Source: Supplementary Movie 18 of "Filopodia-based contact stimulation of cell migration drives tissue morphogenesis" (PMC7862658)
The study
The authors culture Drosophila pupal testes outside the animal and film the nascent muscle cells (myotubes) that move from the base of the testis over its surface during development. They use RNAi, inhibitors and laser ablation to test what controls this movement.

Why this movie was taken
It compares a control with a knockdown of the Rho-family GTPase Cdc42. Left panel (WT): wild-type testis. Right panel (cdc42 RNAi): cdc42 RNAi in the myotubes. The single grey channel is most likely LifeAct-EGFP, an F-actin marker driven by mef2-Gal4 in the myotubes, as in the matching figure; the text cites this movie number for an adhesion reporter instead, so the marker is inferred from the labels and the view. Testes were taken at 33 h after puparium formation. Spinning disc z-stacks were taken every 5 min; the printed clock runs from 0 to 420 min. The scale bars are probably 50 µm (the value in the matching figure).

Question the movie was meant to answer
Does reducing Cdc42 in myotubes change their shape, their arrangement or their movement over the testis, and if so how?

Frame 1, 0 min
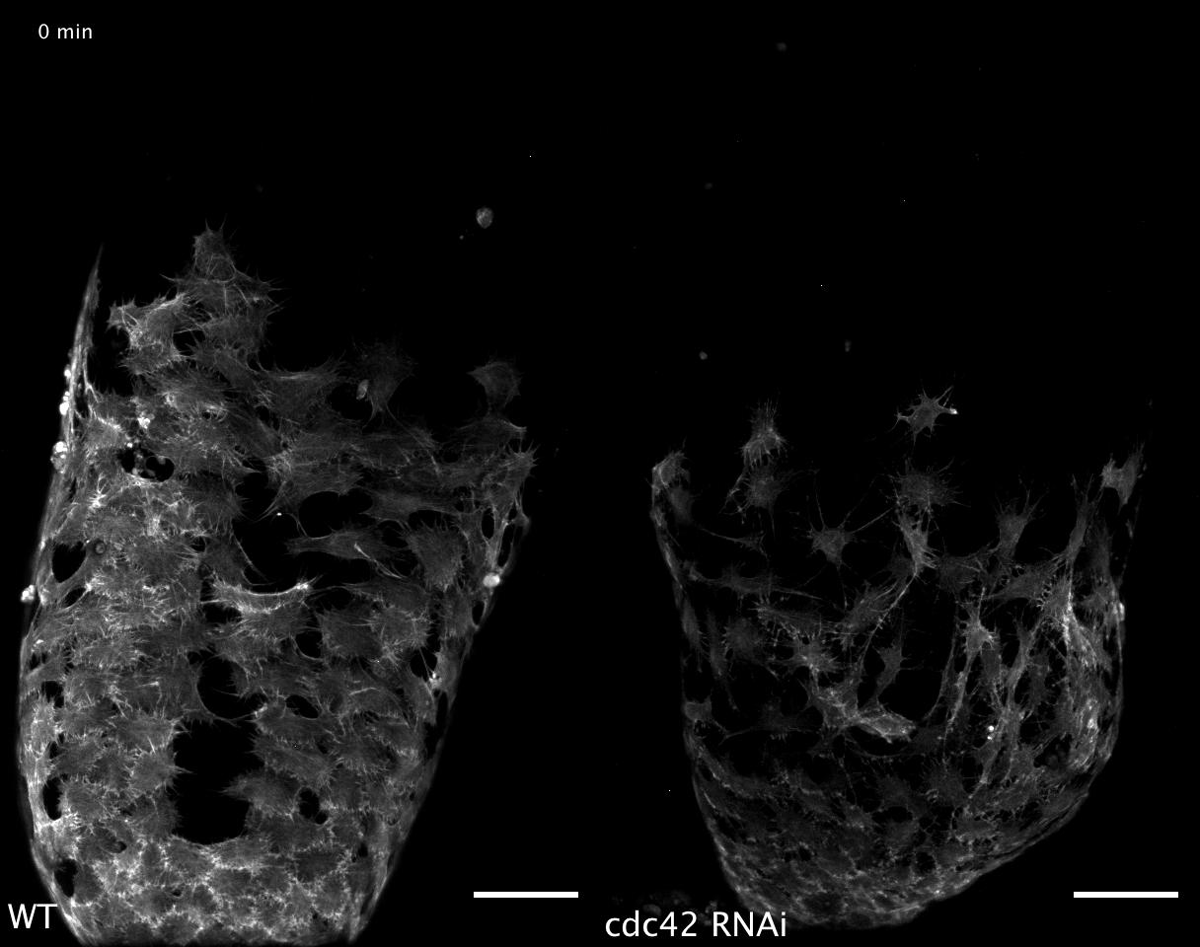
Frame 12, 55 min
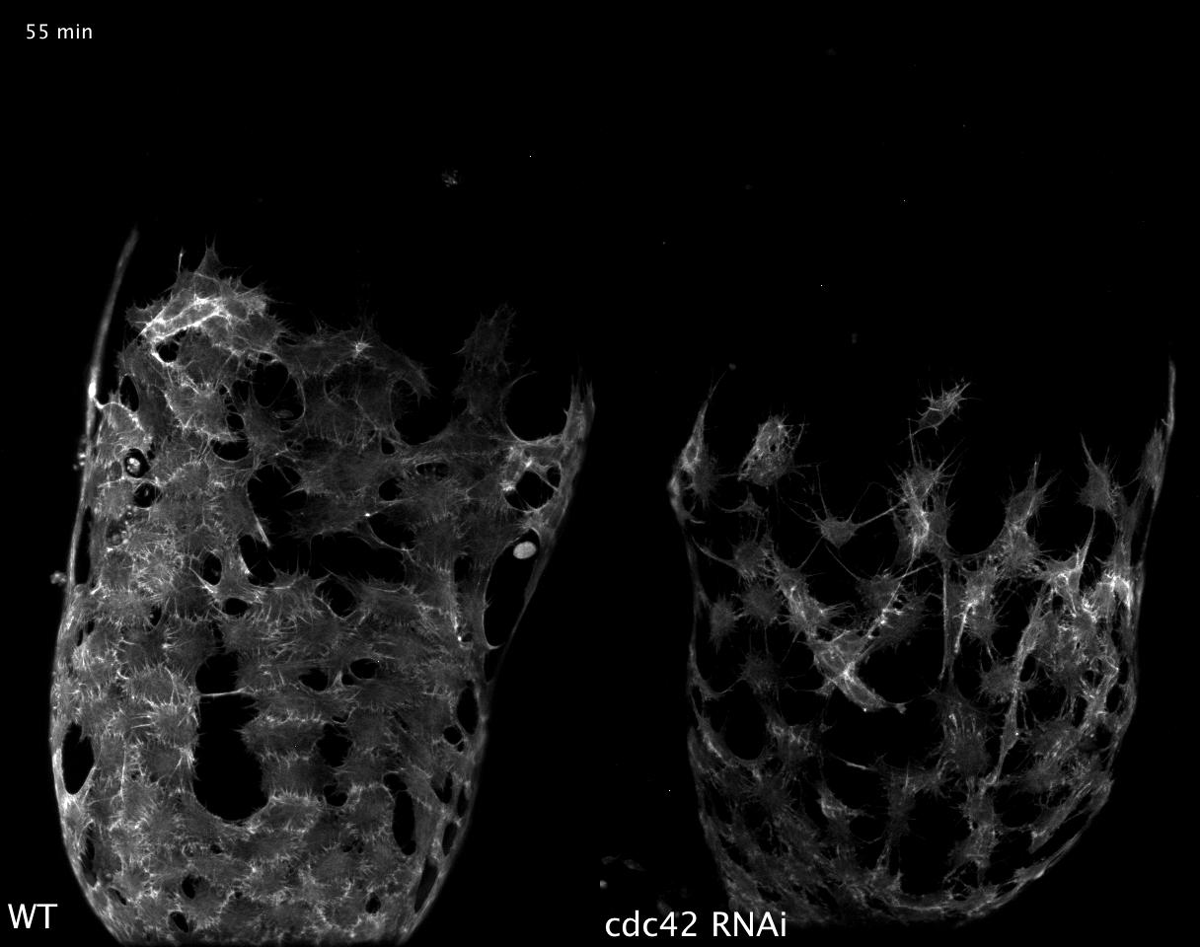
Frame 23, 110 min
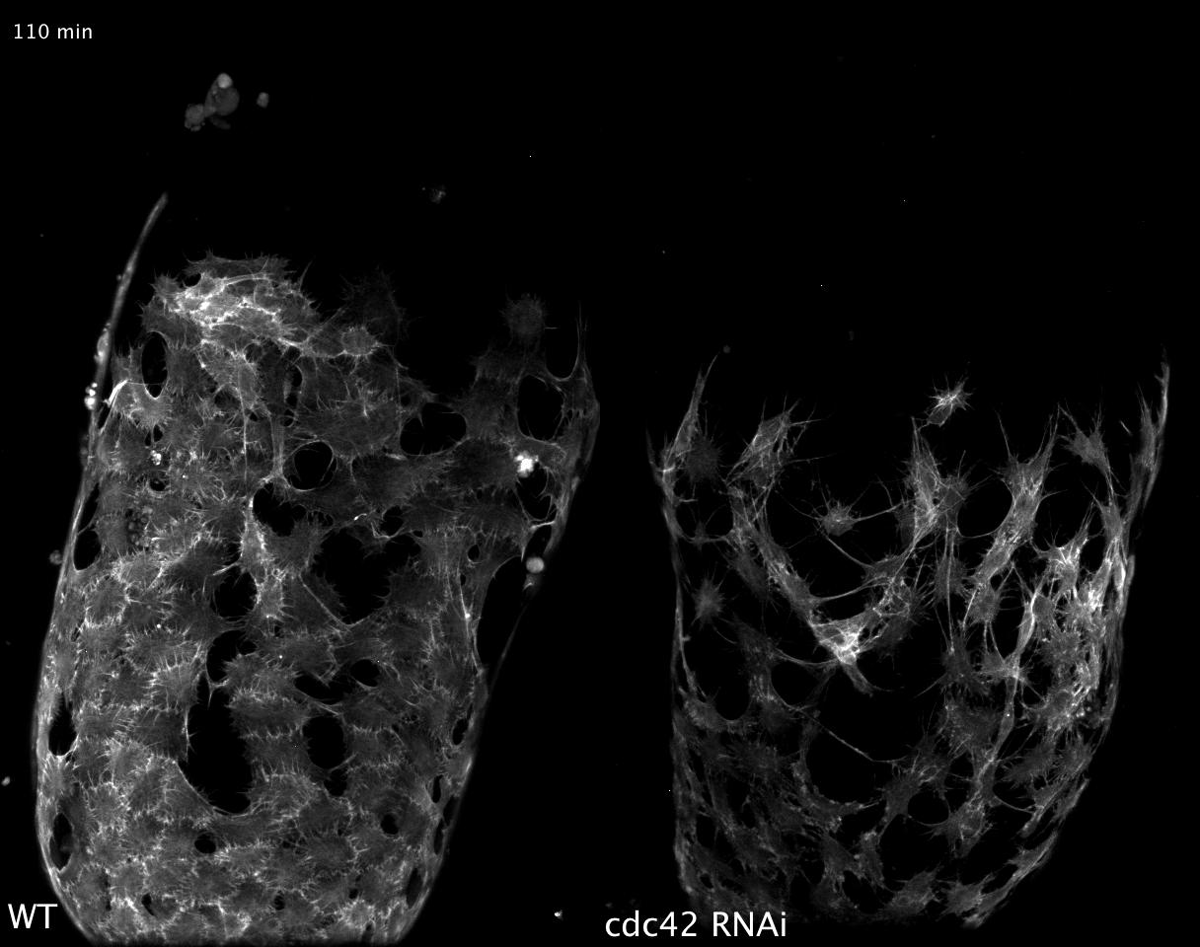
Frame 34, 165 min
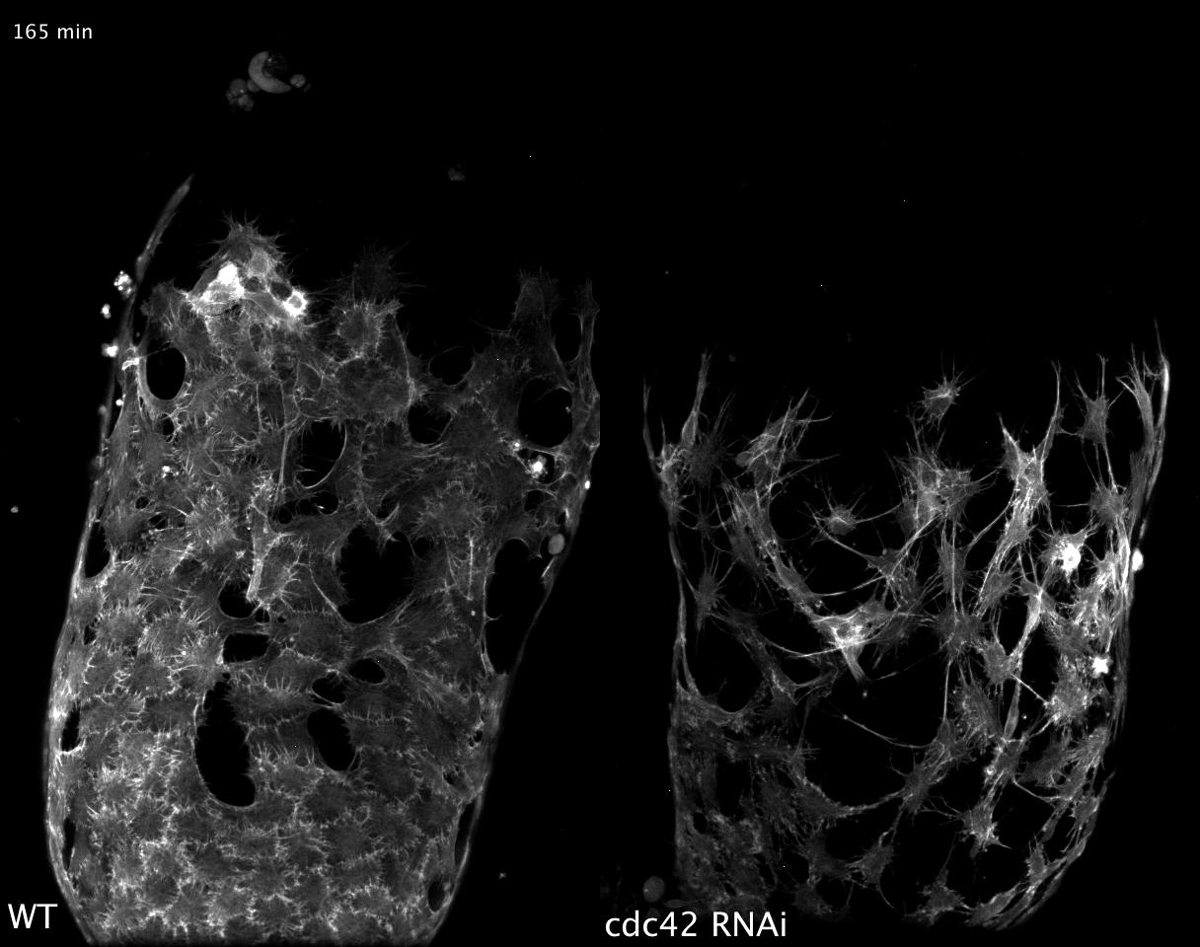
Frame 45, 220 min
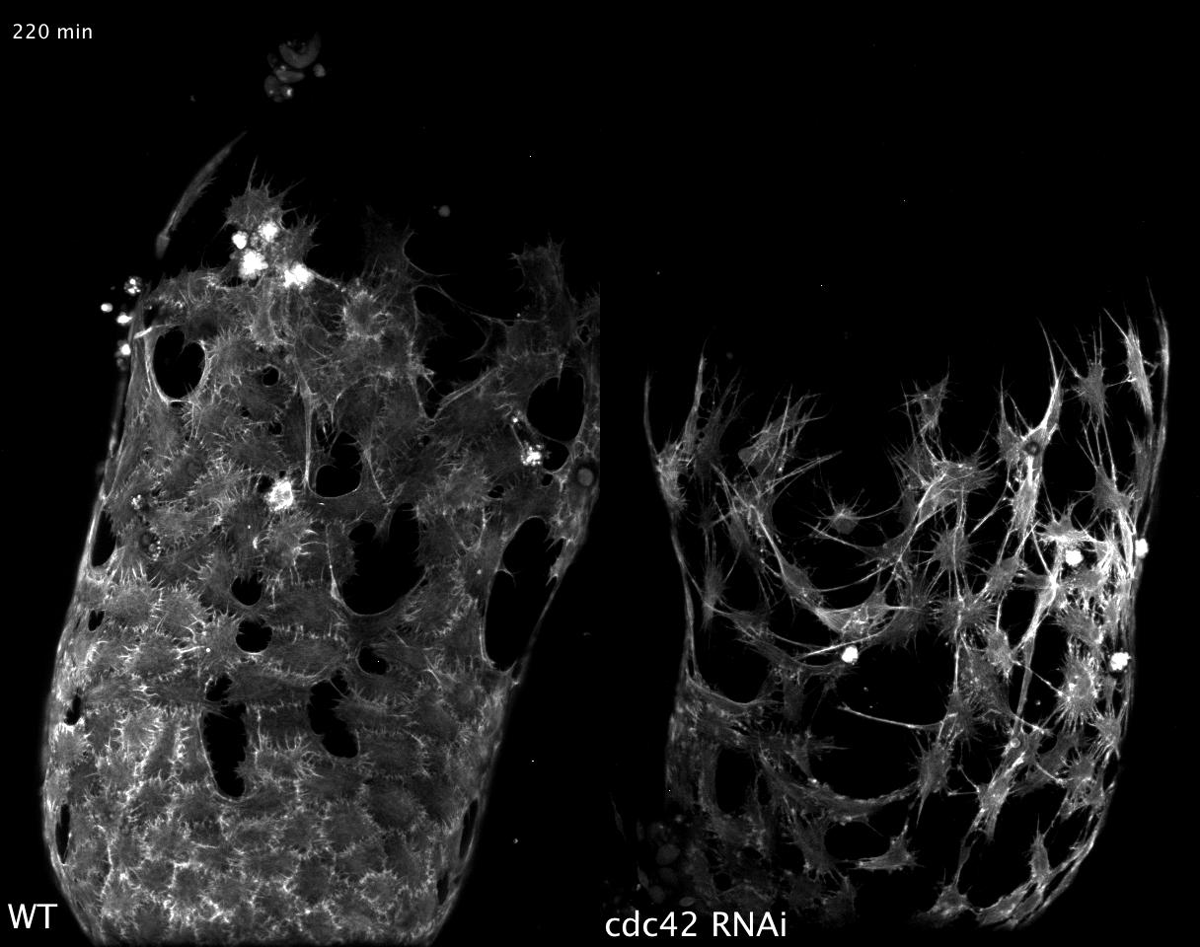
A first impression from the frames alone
One isolated cell stays at the centre of a rounded clearing for seven hours. This cell keeps radial spikes and long processes that reach toward the surrounding rim, yet it neither joins the rim nor travels. Neighbours arrange into concentric arches around it, most clearly from about 165 min. Inference: balanced pull from processes anchored on all sides may hold it, or contacts may repel both sides and keep a cleared zone. Contact-dependent regulation of protrusion is known for migrating cells, but a stationary cell in a persistent ring is a sharper test case than the lone leader.

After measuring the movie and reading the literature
A spiky muscle cell stays put, thinly tethered
In one cultured fly testis whose muscle cells have reduced Cdc42, one star-shaped cell moves little for seven hours while the fibres of its neighbours become arranged in arcs around it; thin processes appear to link it to them, and why it stays and why the arcs form were not tested.

No test of cause exists here: nothing was cut or ablated, contact is judged from a projection, and no empty gap of the same size was available. What follows concerns one cell in one testis.

During testis development, nascent muscle cells crawl as a sheet toward the apex. With Cdc42 reduced, the sheet is loose and slow. The first reader picked out one star-shaped cell in a clearing and proposed balanced pull or mutual repulsion.

The cell is real and is followed in 85 of 85 frames. It moves 16 µm toward the apex by 360 min; later movement is mostly shared drift. Its surroundings become concentric: the orientation index rises from 0.09, unremarkable, to 0.26 at 110 min and 0.37 at the end, above nearly all random centres.

Whether that order needs the cell is open. Small empty gaps here and in wild type have rims as arched when measured at their own scale. At the star's scale, however, 0 of 4 empty-gap readings in this testis and 0 of 6 in wild type match it, and 4 of 23 over all movies reach its lowest concentric value. Those gaps are smaller, so neither comparison settles it.

Stillness is not special: three nearby front cells move 6-19 µm over the same six hours. Two other front cells advance 30-42 µm, so the slowness is local, and one tracked rim cell passes the star. Nor is the cell plainly detached: a process to the right-hand cell is visible in 12 of 12 samples from 30 to 380 min, and a neighbour's process lies close from about 70 min. The clearing shrinks from 38-40 to 26-28 µm.

Lasting overlap and shrinkage speak against repulsion; one rim cell keeping its distance and another receding speak for it. Balanced pull remains untested.

The source paper reports shortened migration, long stable filopodia, gaps and long-lived adhesions after cdc42 knockdown, and loss of direction in isolated wild-type cells until contact. It does not describe this cell; Fig. 6b crops it out after 0 min. Movie 17 shows similar spiky, thinly linked cells without a ring; none of five movies repeats the cell-in-ring.

My reading, inferred at 55%: a poorly motile, thinly linked cell lies by chance in a large gap whose edge cells stretch along it. Next: count lone cells and size-matched empty gaps across cdc42 RNAi testes with membrane and N-cadherin markers, then cut the processes or ablate the cell.

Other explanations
1. Balanced pull through anchored processes, about 20%. For: several process directions, right-hand link 12 of 12 samples, smallest residual step of 19 tracks (0.52 against 0.77-1.9 µm per 10 min; a compact isolated cell is also easiest to track), strongest concentric order in the testis at this scale. Against: no cut or recoil; the persistent link is mainly one-sided; the star's residual motion correlates with nearby cells (0.45-0.66), as local drift would.
2. Repulsion or an organising effect of the cell on its surroundings, about 12%. For: left rim cell keeps 33-38 µm while passing; the right cell moves away (38 to 47 µm); the empty-gap control at the star's scale. Against: a neighbour's process stays near the body for about five hours with no visible withdrawal, upper-left processes extend across, and the radius falls by about 30%.
3. Different or unhealthy cell, about 12%. For: core signal falls from 100 to 76 while the panel brightens; compact diamond-shaped body late. Against: spikes persist throughout. No fate or viability marker.
Display artefact, about 1%: frames are continuous; drift explains only the late shift.

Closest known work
Nearest, opened: PMC7862658 (source). Same: slow, gap-ridden cdc42 RNAi sheet with long stable filopodia, and spiky non-directional isolated WT cells. Left as new: one cdc42 RNAi cell that stays apart for seven hours inside a progressively concentric, shrinking clearing. PMC5769643 (opened, passages): holes in the muscle sheath after N-cadherin, Armadillo, sqh or zip knockdown; no such cell in those passages. Abstracts only, not opened: PMC4309897 and PMC4510701 (empty epithelial gaps edged by contractile cables), PMC4398973 (hemocyte repulsion on contact); different tissues.

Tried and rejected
My first report said empty gaps are equally arched. That holds for small gaps at their own scale but not at the star's scale, so it is narrowed. It also said front-row neighbours barely move (now 3 nearby cells; two others advance) and that cells overtake it (now 1 tracked cell). Spike asymmetry as a force proxy was rejected: the neighbour's process contaminates it. Spike lifetimes by rim contact were not measured (5 min sampling, overlap). The first ring script gave no output. Two searches found no closer case.

